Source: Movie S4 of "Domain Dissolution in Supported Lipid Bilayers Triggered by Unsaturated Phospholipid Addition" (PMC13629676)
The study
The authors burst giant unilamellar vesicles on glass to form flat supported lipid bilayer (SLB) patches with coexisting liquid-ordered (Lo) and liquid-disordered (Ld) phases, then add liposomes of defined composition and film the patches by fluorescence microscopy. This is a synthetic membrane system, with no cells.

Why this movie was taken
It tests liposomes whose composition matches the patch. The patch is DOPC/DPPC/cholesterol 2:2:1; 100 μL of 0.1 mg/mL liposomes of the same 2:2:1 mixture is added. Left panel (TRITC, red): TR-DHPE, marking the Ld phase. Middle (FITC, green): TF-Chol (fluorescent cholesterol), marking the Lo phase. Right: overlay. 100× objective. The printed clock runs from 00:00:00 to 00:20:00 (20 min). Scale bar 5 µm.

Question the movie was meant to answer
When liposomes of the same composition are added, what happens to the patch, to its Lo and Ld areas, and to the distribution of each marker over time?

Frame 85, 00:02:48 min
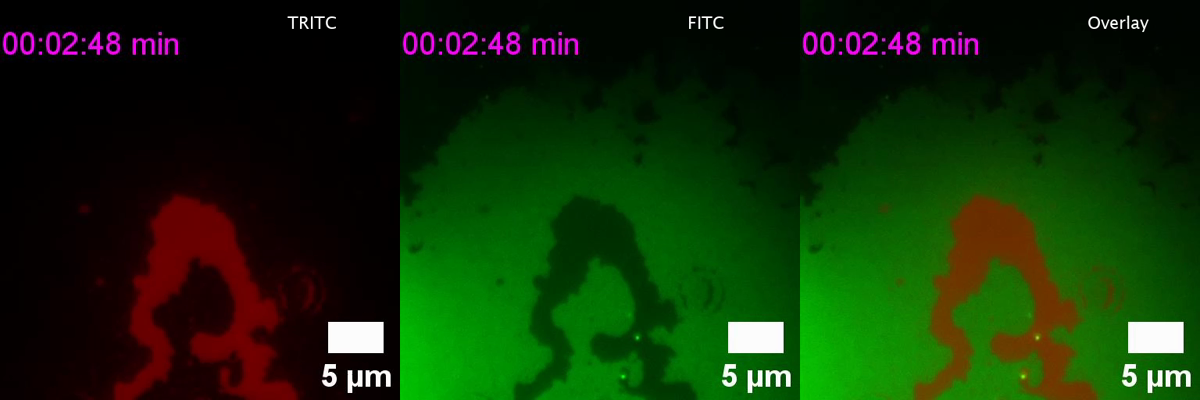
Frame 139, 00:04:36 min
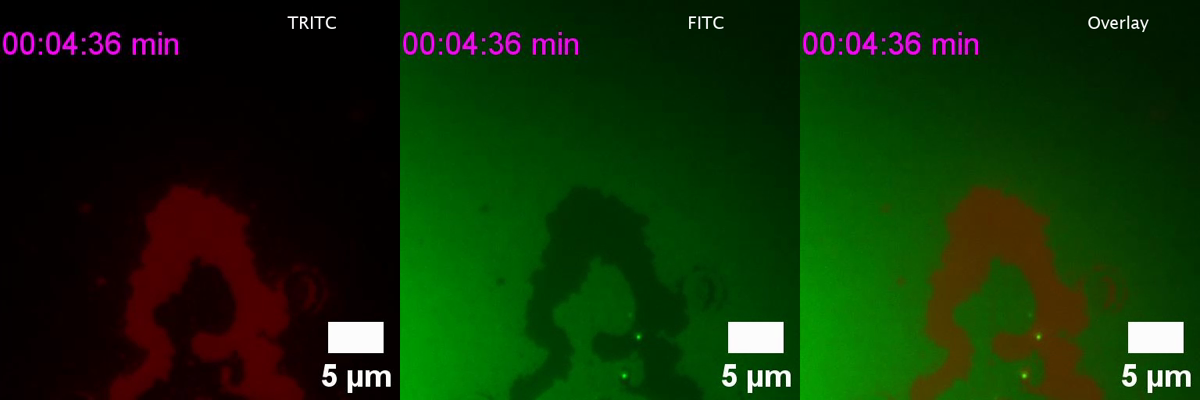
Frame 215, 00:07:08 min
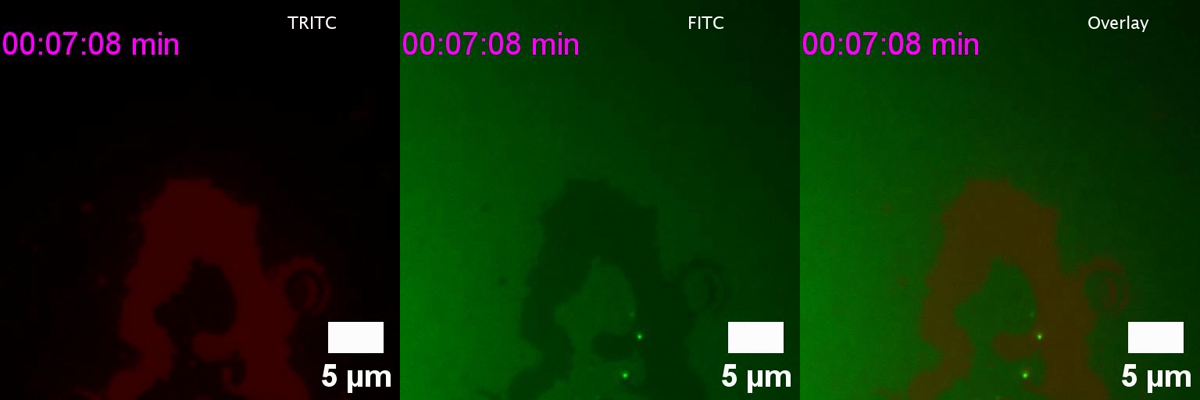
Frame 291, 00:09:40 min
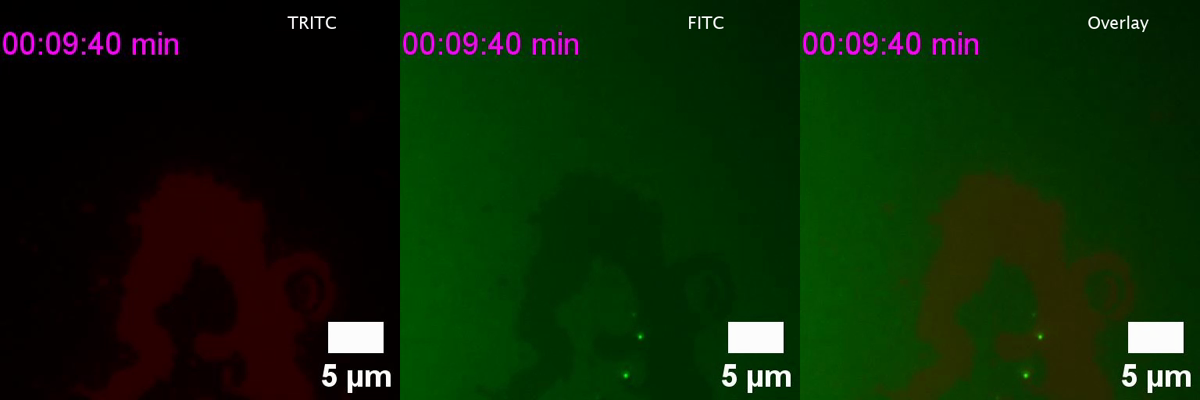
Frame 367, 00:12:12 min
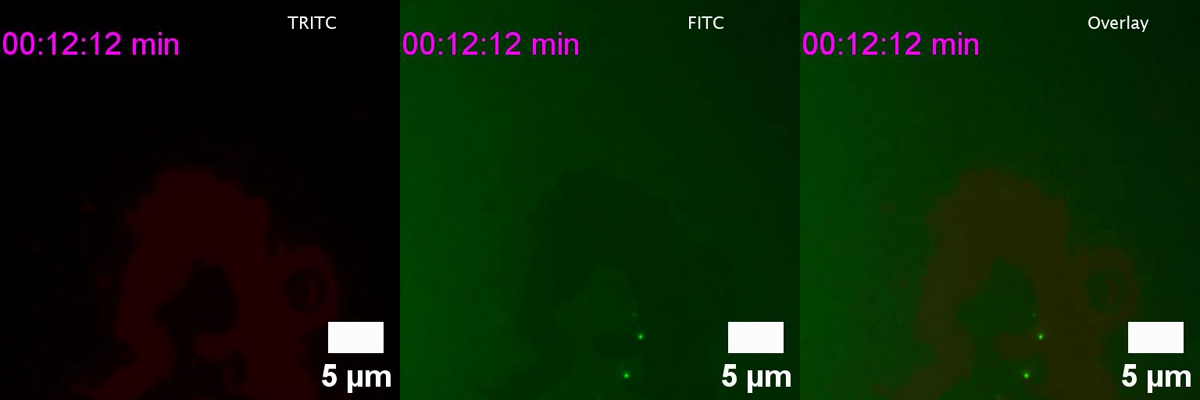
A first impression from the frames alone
Ld converts only newly laid membrane; both original Lo footprints survive as ghosts. Seen: the Ld belt moves several µm into the sheet while the core outline barely changes. The round body appears to follow the same rule. Its Ld arcs thicken into a ring on the outside, and the TR-DHPE-poor centre late in the movie (roughly 3.5-4 µm, read from the contact sheets) is close to the body's starting diameter (about 4 µm), long after its TF-Chol drained into the sheet. Two separate objects therefore seem to keep their original Lo area, while Lo-looking membrane made later is turned into Ld. Established: an Lo domain already at its tie-line composition has no Ld to give up, whereas membrane of overall 2:2:1 composition should separate into both phases. Inference: the sheet that looks Lo-like is probably a metastable or finely mixed membrane that drains into existing Ld. Alternatively, giant-vesicle membrane is held on the glass differently from liposome-made membrane.

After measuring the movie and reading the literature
Fluid phase invades new membrane, spares original domains
In one movie, the fluid region of a two-phase membrane patch spreads about 2.6 micrometres into membrane newly laid by matching liposomes, but leaves three of four original ordered areas that it meets close to their starting outlines.

What could not be tested comes first. There is one matched-liposome movie with one patch; the sheet's composition, order and diffusion were never measured; no unlit control exists; and the Figure 9 image was not available. The observation is secure for this patch; the cause is inferred.

The patch has an ordered (Lo) core inside a disordered (Ld) belt. Matching liposomes add a green, Lo-looking sheet, and the belt widens. After drift removal, its outer edge advanced by a median 2.57 µm between frames 85 and 601, whereas the core's edge moved 0.19 µm, in the sense of slight core growth. The measured field was covered by frame 103, yet Ld area rose from 165 µm2 at frame 85 to 327 at 601, so sheet was replaced. TF-Chol alone shows the same: to frame 301 the belt's top edge moved 25 pixels and the inner-right edge 0.2. An Ld tongue walled by original Lo stayed 2.4-2.5 µm wide throughout.

Of four original green areas that the belt met, three kept their footprint: the core, the round body and a small satellite. The fourth, a dim fragment on the belt edge, was overrun; it may be early liposome material, but it counts against a strict rule. The body's late size also depends on threshold: 11.8 or 4.7 µm2 at frame 601, against 14.2 at the start.

Original Lo is not immovable. With DOPC liposomes it shrank from 178 to 105 µm2 by frame 80 in Movie S1 and also retreated in S2. Weak pinning that strong DOPC driving overcomes remains possible, and the static tongue fits pinning too.

I favour phase equilibrium: original Lo has no Ld lipid to release, whereas a 2:2:1 sheet does. The slowing, roughly t^0.6 advance agrees. One measurement goes against the first reader's mechanism: near the body the sheet holds at least as much TF-Chol as original Lo and little TR, so a fine equilibrium mixture is disfavoured. The sheet may be a supersaturated single phase, or have structure that the dyes miss. AFM and bleaching recovery in core and sheet would decide.

The paper already reports that Ld enlarges and both phases persist. What is left as new is that the growth is one-sided and spares original Lo. I found this in none of ten searches. It is a tidy effect, largely what phase equilibrium would predict.

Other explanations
1. Original giant-vesicle membrane is pinned or held differently on the glass (about 25%). For: the paper says domains in such patches have restricted mobility; the Ld tongue and inlet are equally static, which pinning also predicts. Against: original Lo retreats in S1 and S2. Strong DOPC driving may overcome weak pinning, so it is not excluded.
2. Photo-oxidation enlarges Ld (about 8%). For: TR falls more than tenfold; peroxidation raised Ld fraction from about 0.3 to 0.4 in PMC10797634. Against: the core shares belt and light but does not shrink. No dark control.
3. Exchange with liposomes in solution (about 7%). Against: no net mass added to complete DOPC bilayers by QCM-D; exchange without net mass is left open by the authors.
4. Threshold, bleaching, drift or compression artefact (about 3%). Against: each dye alone gives the result and the inner boundary is an internal control.
5. Body and satellite are double-layered or adsorbed objects (about 2% for the whole effect, higher for these two). The body has concentric rings. The flat core does not depend on this.

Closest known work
Nearest opened: PMC13629676 (source). Same movie; Ld enlargement and persistence of both phases are already reported. Left as new: growth is one-sided, into liposome-made membrane, with original Lo footprints spared.
PMC9097520 (opened at passages): GUV patches on glass and PDMS, and cited work that free edges catalyse vesicle fusion; the passages do not treat Lo/Ld boundary motion. PMC10797634 (opened at passages): peroxidation raises Ld area fraction in plasma-membrane vesicles; bears on a rival only. Listing only, not opened: PMC9415343 (nanodomains in planar bilayers); PMC10257014 (fused Lo and Ld giant vesicles, redistribution along tie lines). Ten searches (18-20, 22-25, 31, 34, 35) found no report of the asymmetry; paywalled work was not reachable.

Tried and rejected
A single-threshold belt area merged with background before frame 85. The high-pass texture test was dropped: core noise about 0.03 against 0.01 in sheet, opposite to what a finely mixed sheet predicts, but puncta and compression limit it. TF contrast after frame 421 was not used. S1 TF area after frame 100 and S2 after 50 fail as contrast vanishes. S5 was not scored: drift, autoscaling, growth over glass. Whether the body is single-layered, and what the overrun fragment was, could not be settled.

